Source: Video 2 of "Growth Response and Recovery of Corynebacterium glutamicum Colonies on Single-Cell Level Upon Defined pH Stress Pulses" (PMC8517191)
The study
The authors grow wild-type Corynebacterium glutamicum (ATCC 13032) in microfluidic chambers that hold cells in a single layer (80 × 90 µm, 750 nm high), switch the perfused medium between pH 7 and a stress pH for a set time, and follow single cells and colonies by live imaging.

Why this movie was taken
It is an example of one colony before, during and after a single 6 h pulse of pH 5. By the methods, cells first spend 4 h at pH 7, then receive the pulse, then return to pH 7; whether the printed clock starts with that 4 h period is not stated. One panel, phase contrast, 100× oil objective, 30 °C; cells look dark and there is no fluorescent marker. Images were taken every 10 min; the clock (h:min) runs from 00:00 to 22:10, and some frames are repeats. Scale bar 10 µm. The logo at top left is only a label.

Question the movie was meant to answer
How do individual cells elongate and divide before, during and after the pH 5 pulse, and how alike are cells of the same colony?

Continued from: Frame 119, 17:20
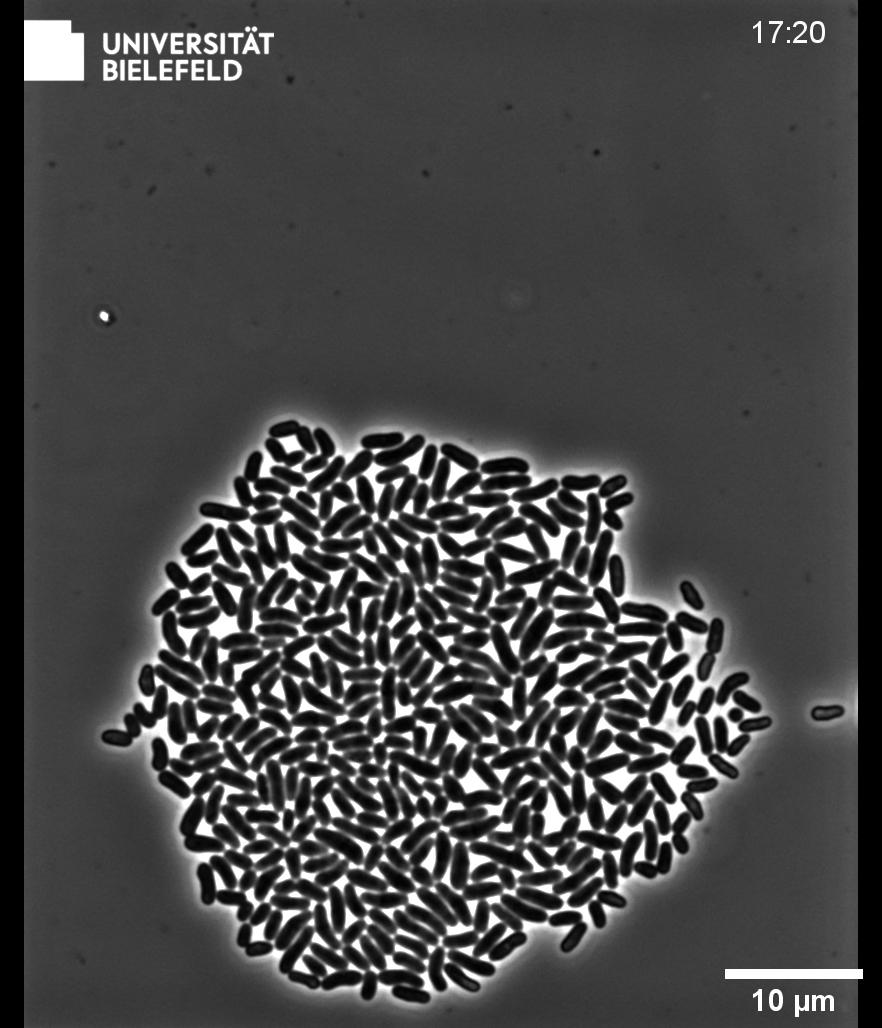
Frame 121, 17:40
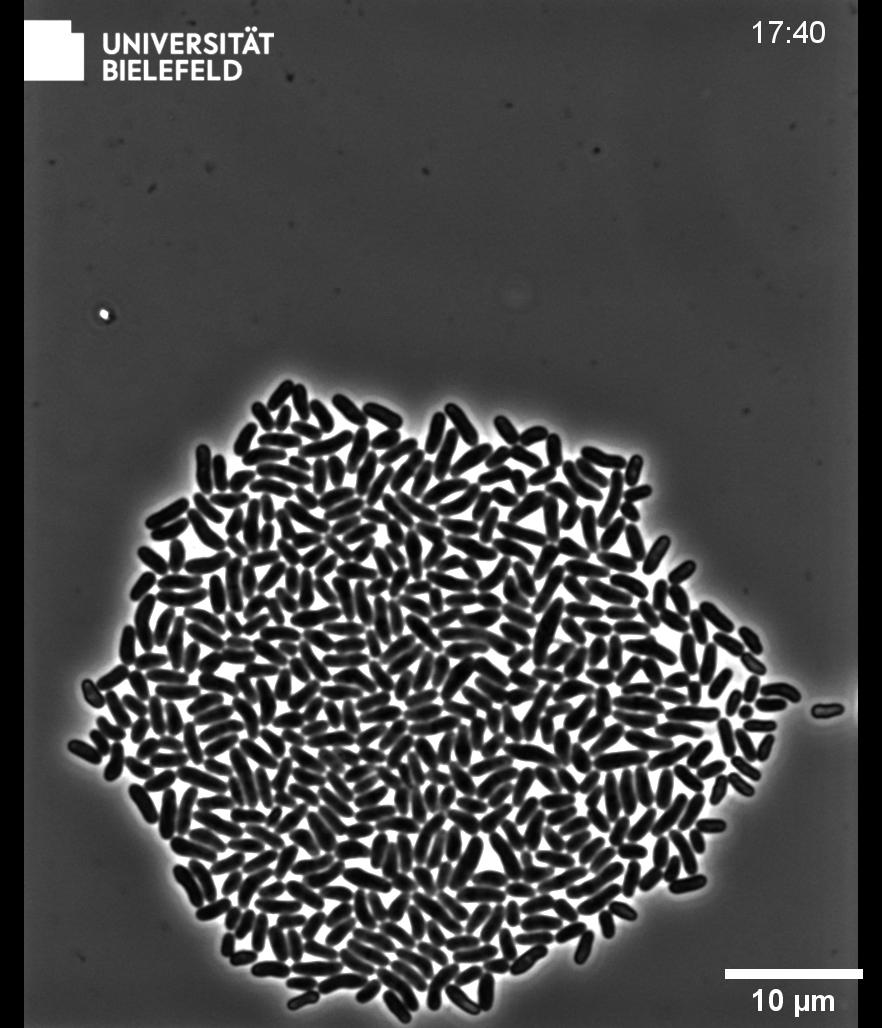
The colony keeps growing exponentially, with no sign of slowing in its overall rate as it fills the chamber floor. Its footprint widens about 1.2-fold in 20 min, a doubling every 75-80 min within measurement error, so the pre-pulse pace is now fully restored. Rods deep in the packed layer are slightly shorter than those at the margin, about 2.4 against 2.65 µm, a difference not seen before the arrest. Crowding or a slightly poorer nutrient supply could shift size this way, but growth is not yet limited.

Snapping division continues: a rod of about 3 µm on the upper edge at 17:30 is replaced by a V of two shorter rods at 17:40. One unusually thick, tapered rod inside the colony lengthens from about 4 to 5 µm without dividing. It comes from the long central rod that split by 16:40, so its lineage still tends to divide late.

The notch fills as rods swing into it, supporting mechanical rearrangement rather than locally slow growth. The isolated slender rod remains about 2 µm long while the front closes to within about 1 µm, so it is still inactive.

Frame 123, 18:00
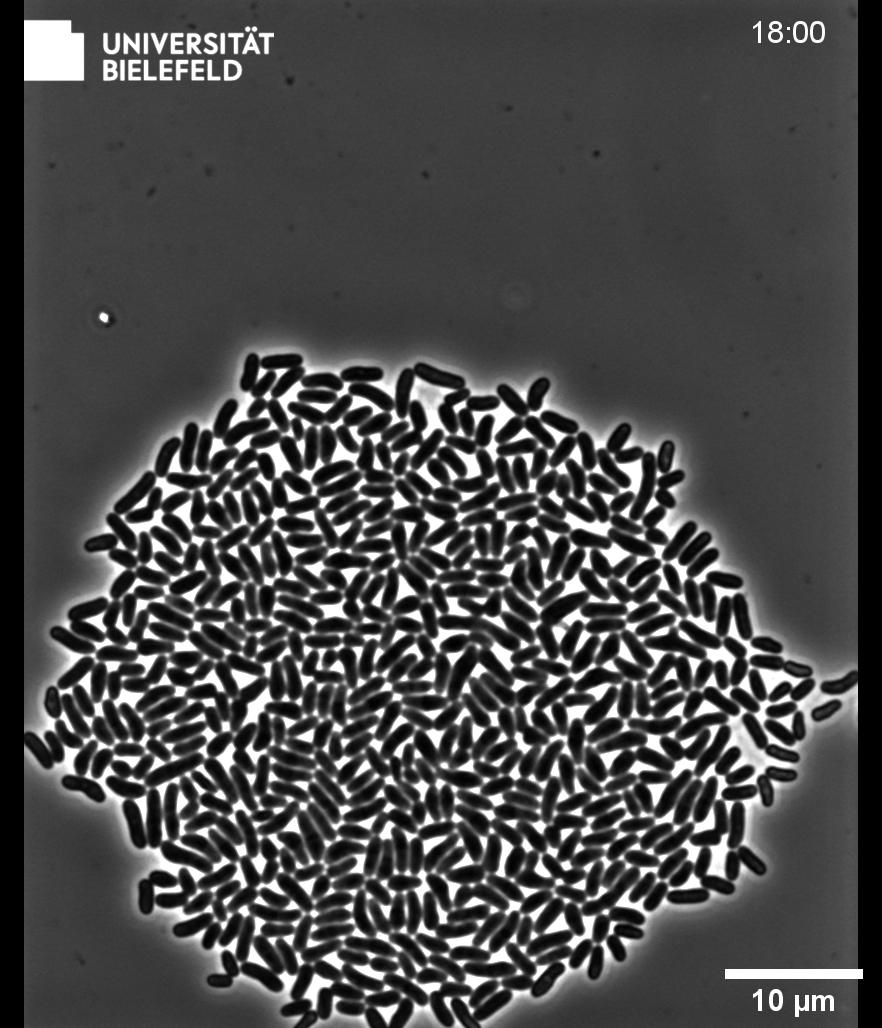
The colony keeps growing exponentially, and its conspicuous thick rod divides. The visible footprint expands about 1.2-fold in 20 min, a doubling every 75-80 min. The lower edge now runs out of view, so this is a minimum, and the field is smaller than the chamber, so the cells have not necessarily met a wall.

The thick, tapered rod inside the colony is still single at 17:50, about 5 µm long, and by 18:00 a V of two rods lies in its place. The products differ: one is still thick, about 3.5 µm, and the other thinner, nearer 2.7 µm. Its septum was therefore late and off centre rather than blocked, snapping worked normally, and the abnormal width passed to one daughter. A second thick, kinked rod nearby remains without a clear division.

Slender rods around the former notch are pushed outward and turned, and a gap briefly opens behind them. The isolated rod rotates but stays about 2 µm long, so it remains inactive. The longer rod beside it probably came from just outside the field, not from division. The small round cell can no longer be identified confidently.

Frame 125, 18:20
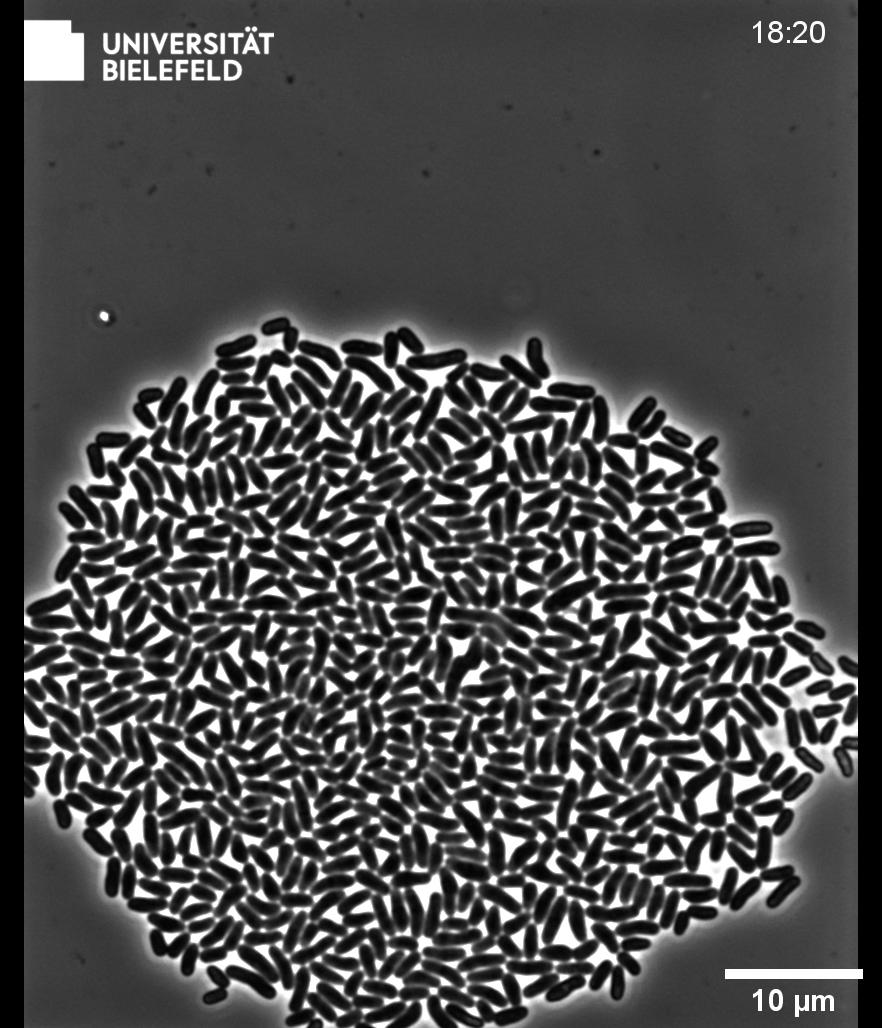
The colony keeps growing exponentially, and division is still keeping pace with elongation in most rods. The upper front advances about 2-2.5 µm in 20 min and the footprint spreads roughly 1.2-fold, near the earlier 75-90 min doubling. Three sides now run out of view, so any cell count is a minimum. On the upper margin away from the slender cluster, a rod of about 3.5 µm at 18:10 gives way to a V of two shorter rods at 18:20, consistent with snapping.

The thick, kinked central rod is still the exception: it lengthens from about 3.5 to 4.5 µm or more and looks irregular, with no clear division. Polar wall growth probably continues while its septum is delayed or misplaced, although tightly pressed neighbours could blur its outline.

The slender cluster is pushed outward, its rods still about 2 µm long. The front has caught up with the isolated rod, which can no longer be traced reliably, so its lasting inactivity cannot be tested further.

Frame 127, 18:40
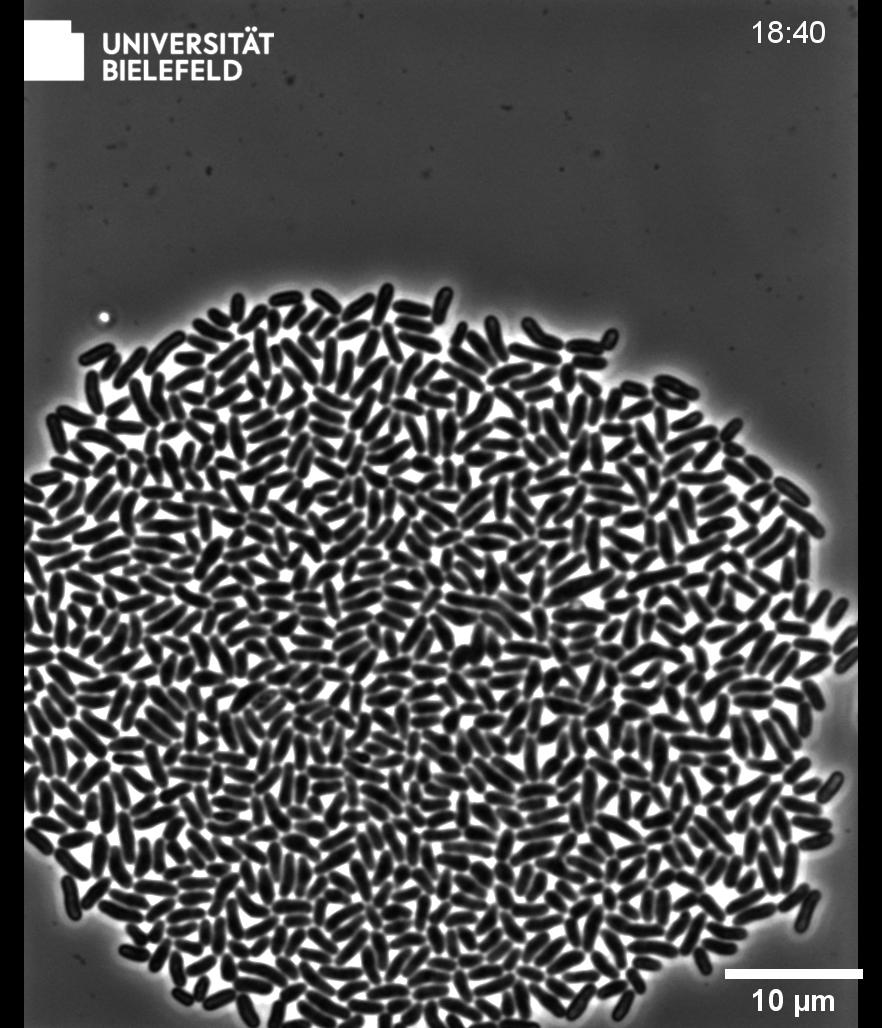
The colony keeps expanding exponentially: the upper front advances another 2.5 µm or so in 20 min, close to the pre-pulse pace. Interior rods are slightly shorter than marginal ones, about 2.1 against 2.3 µm, so crowding or a mild nutrient gradient may already affect cell size, although it has not yet slowed the spread.

The slow subpopulation is vanishing from view. Most of the slender cluster is still at the margin at 18:30, but by 18:40 nearly all of it has gone and ordinary dark rods form that edge. So abrupt a loss suggests that flow, or a sudden shift of the colony, carried them out of the field. The colony's growing uniformity therefore partly reflects the loss of laggards and dilution by faster cells, not recovery of every cell.

The thick daughter of the 18:00 division grows on, from about 3.6 to 4.4 µm, at about the colony's pace. Nearby, another thick, dark rod becomes a compact, lobed shape beside a gap, through either division or tilting.

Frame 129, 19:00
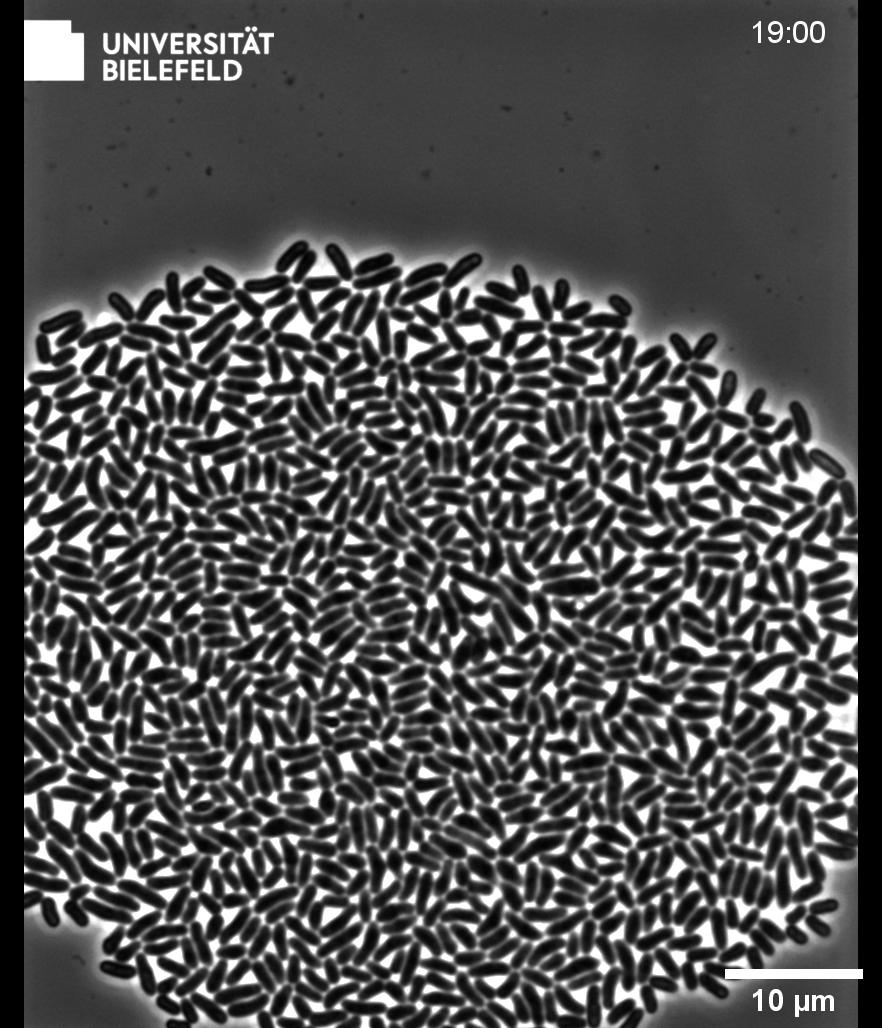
The colony keeps growing at about its pre-pulse pace. Its upper front advances roughly 3 µm in 20 min, consistent with a doubling every 70-85 min, so the densely packed layer as a whole is not yet running short of nutrients.

The thick rod has probably divided again, about 50 min after its previous division. By 18:50 a rod of about 3.4 µm occupies its place, with a shorter rod angled from its end, and this arrangement remains at 19:00. The septum again formed off centre, and the larger product is still thick. Division timing in this lineage is thus no longer slow, but its width and septum position stay abnormal, perhaps because the same thick old pole is inherited each time; crowding leaves the fate of the smaller product uncertain.

A pale rod at the margin stays about 2.6 µm long while growing neighbours push it outward, so some cell-to-cell heterogeneity remains.

The compact, lobed dark shape near the centre persists as its adjoining gap closes, favouring tilted or overlapping cells over simple division.

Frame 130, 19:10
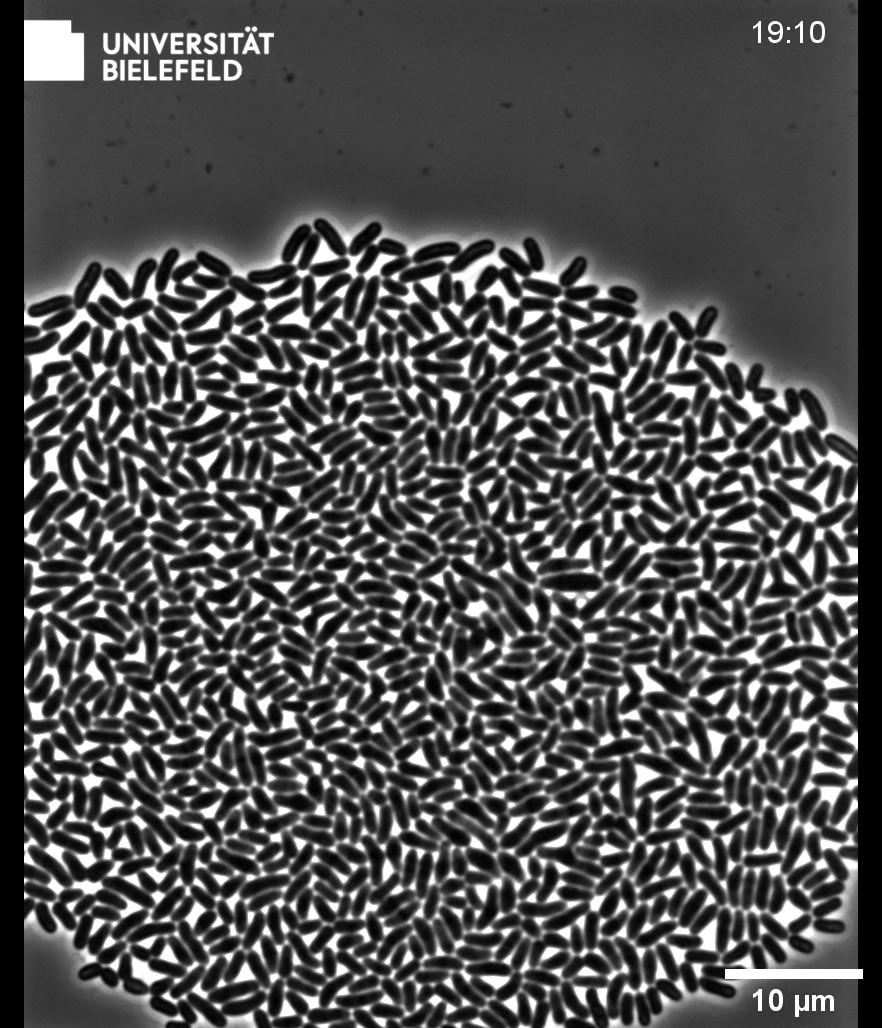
The colony keeps growing at no less than its pre-pulse pace: the upper front advances about 1.8-2 µm in 10 min, while the centre stays almost in place and cells on all visible sides move outward. This pattern means that elongation throughout the monolayer, not only at its rim, drives the spread. One 10 min step is too short to claim acceleration.

Snapping division continues inside the packed colony. Below the centre, a curved rod of about 3 µm gives way to two short rods at a sharp angle, and a gap opens beside them, probably as the snap and neighbouring growth rearrange the packing.

The thick rod lengthens from about 4 to 4.4 µm, roughly the growth expected at the colony's pace. It is still single, but it divided only about 20 min ago, so this is ordinary growth between divisions in a cell that stays abnormally wide.

Dark, hooked or lobed shapes remain near the centre, consistent with crowded cells tilting or overlapping. The pale marginal rod is being pushed out of view, so its dormancy can barely be tested further.

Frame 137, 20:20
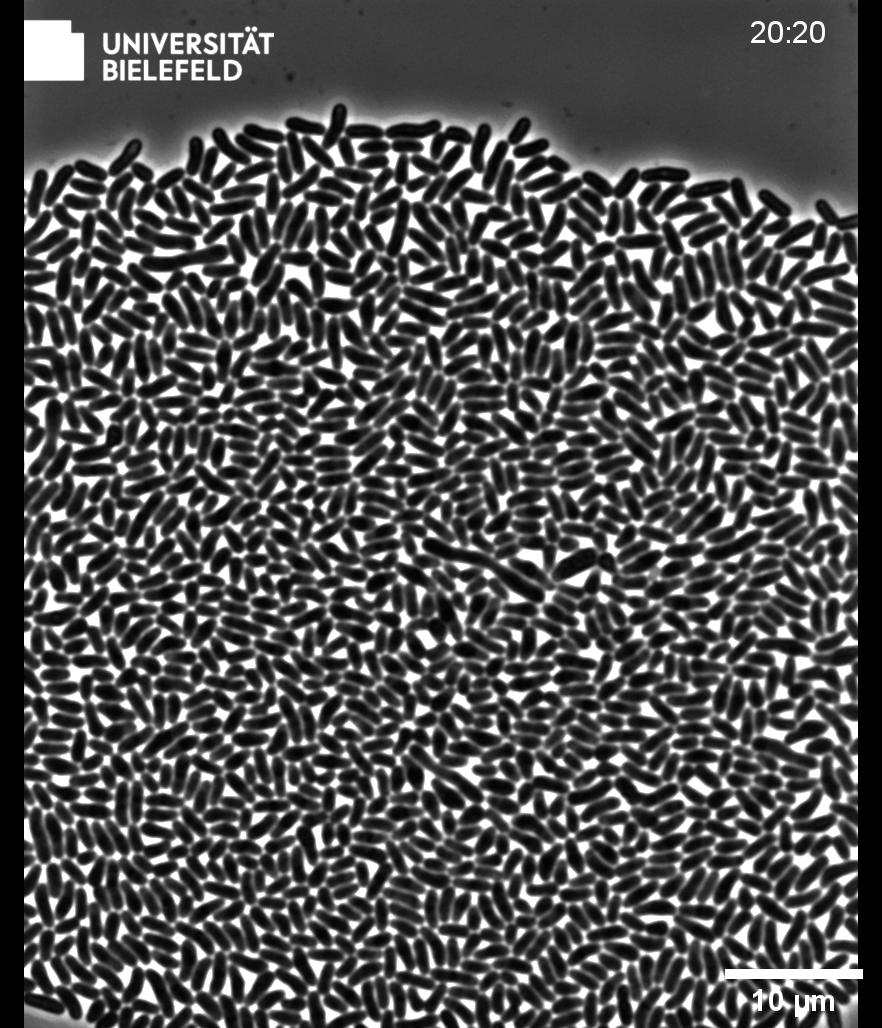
The colony keeps growing, but its outward spread appears to be slowing. The upper front advances about 8-9 µm in 70 min, averaging 1.2 µm per 10 min, against 1.8-2 µm in the previous step and roughly 10 µm expected at the pre-pulse pace. Interior rods are somewhat shorter and more tightly packed than edge rods, about 2.0 against 2.2 µm, so the front may understate growth. Crowding pressure could explain both changes, as could early nutrient limitation or contact with a chamber wall outside the field; tilting or focus could also make interior rods look shorter.

Septation remains abnormal in a few cells near the centre. The thick rod shortens from about 4.4 to 3.5 µm by 19:20, reaches about 4.5 µm by 20:00, then shortens again, with a small cell at its end by 20:20. It probably keeps dividing off centre, every 30-60 min, and retains its width. Beside it, a curved file extends from about 7 to 9 µm, either a filament with blocked septa or unsnapped cells end to end.

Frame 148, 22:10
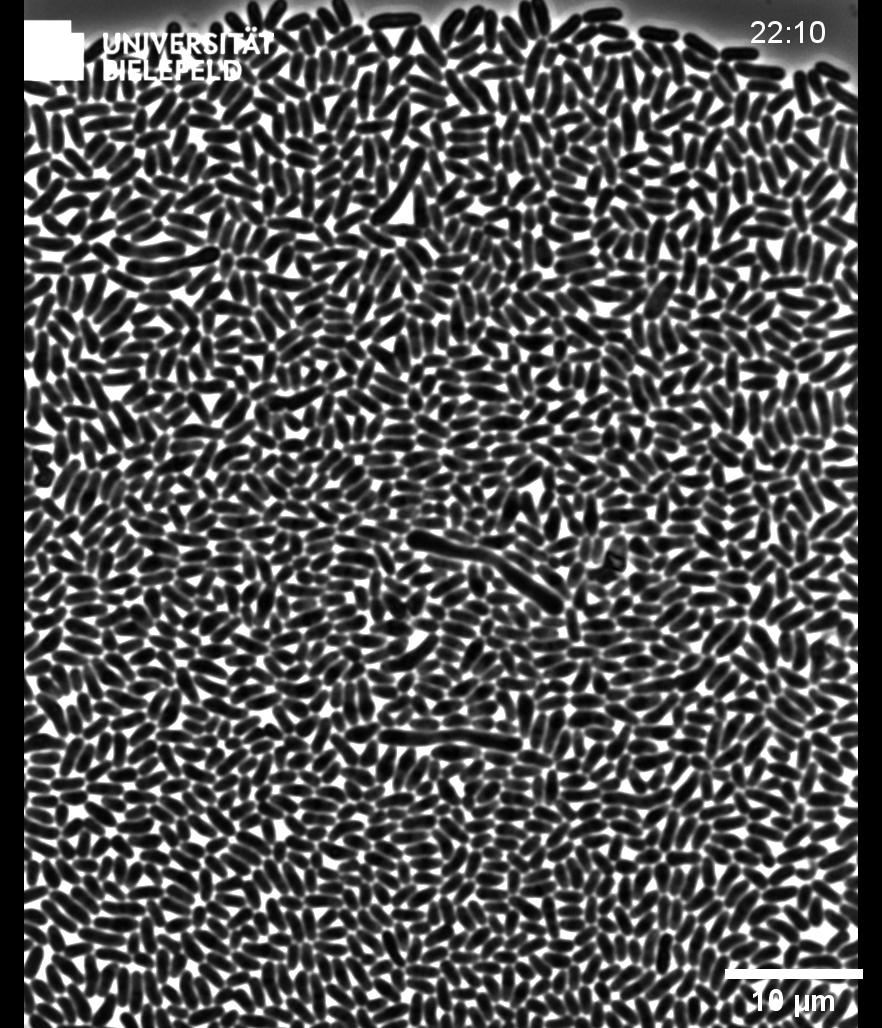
The colony's spread slows further, although division continues. The upper front advances only about 6 µm between 20:20 and 21:30, less than half of that expected at the pre-pulse pace, and then nears the limit of the field, where it can no longer be measured well. Median rod length is now about 2 µm, down from about 2.6 µm at 16:50, and by 20:50 the margin is about as short-celled as the interior. Shorter cells and slower spread together suggest slower growth, through crowding, poorer nutrient supply or contact with unseen chamber walls, and cells leaving the chamber would hide some growth. Because the earlier pace had already returned, a direct effect of the acid pulse is less likely.

A few cells keep abnormal fates. The curved file stays smooth and lengthens from about 9 to 12 µm, favouring a filament that continues polar wall growth without completing septa; a rod below it probably extends from about 6 to 10 µm. Beside the file, the thick rod, whose lineage leads back to the first leader, shrinks to a small, irregular remnant, most clearly between 21:20 and 21:30, suggesting lysis. A wide, paler rod nearer the front barely grows from 21:00. Whether these fates are delayed acid damage or arose independently cannot be told here.

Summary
*Corynebacterium glutamicum* grows by adding wall at its poles, then builds a septum and separates daughters by snapping (molecular details are from other work). In this colony, elongation and division were balanced at first: about nine cells became 85-90 by about 04:00, doubling every 80 min. Most growth then stopped within 10-20 min and resumed from 10:10, matching a 6 h pH 5 pulse from 04:00 to 10:00 if the clock began with the 4 h pH 7 phase. In other work, this species holds its internal pH only between external pH 6 and 9 [PMC2807442], so the cytoplasm probably acidified.

The arrest was not uniform. The median cell shrank slightly, but a few cells kept growing slowly, and most of these later led recovery. They responded almost at once after 10:00; the first leader reached about 6 µm at 11:50 and 7 µm at 12:10, and a V lay in its place at 12:20. Most other cells did not follow. The colony regained its earlier pace by about 17:00 largely because the resumed minority multiplied, and held it to about 19:10. Spread then slowed and cells became shorter, probably through crowding or poorer nutrient supply.

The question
Before the pulse, cells divided at about 2-4 µm, and nearly every one enlarged by at least 40% within 90 min. During it, most short and long rods alike stopped elongating, and none visibly divided. Afterwards, leaders elongated before dividing, at about 4, 5 and 7 µm.

Cells of the colony were alike in growth and in the speed of arrest, but not in survival of growth. At 14:10 about a third of the traceable original cells had enlarged by at least 40%, and nearly 60% had barely changed. The study's Table S1 agrees that most cells do not regrow after this pulse (31 growing, 82 not). Close relatives often differed: most families descended from one cell at 01:40 that contained a grower also contained non-growers, although one family of six held four growers. Tracing loses cells after about 13:00, pulse timing is inferred, and there is no unpulsed control.

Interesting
1. Growth under acid foretold recovery. Seven of eight cells that gained over 15% in area during the pulse had enlarged at least 1.4-fold more by 13:20, against about six of the other 66. Better pH homeostasis in those cells could explain this. The association is fairly secure for this one colony; the cause is a guess. A cytoplasmic pH sensor with lineage tracking would test it.

2. The first leader's lineage stayed thick and divided late, later off centre, and one thick descendant seemed to lyse at 21:20-21:30. Two nearby rods became filaments of 10-12 µm. This could be inherited pole damage, an SOS division block, prophage activation or chance. The paper's 2 h pH 5 movie also contains a thick rod, but no comparable filaments in its last frame. Membrane and DNA stains, SOS and prophage reporters, and unpulsed controls would separate these.

3. Pale, slender rods at the edge stayed about 2 µm long for hours, some probably shed from the colony, and most vanished from view at 18:40. Their loss makes the colony look more uniformly recovered than it was. Inactivity while visible is fairly sure; death is not shown. A viability dye and outflow imaging would test this.

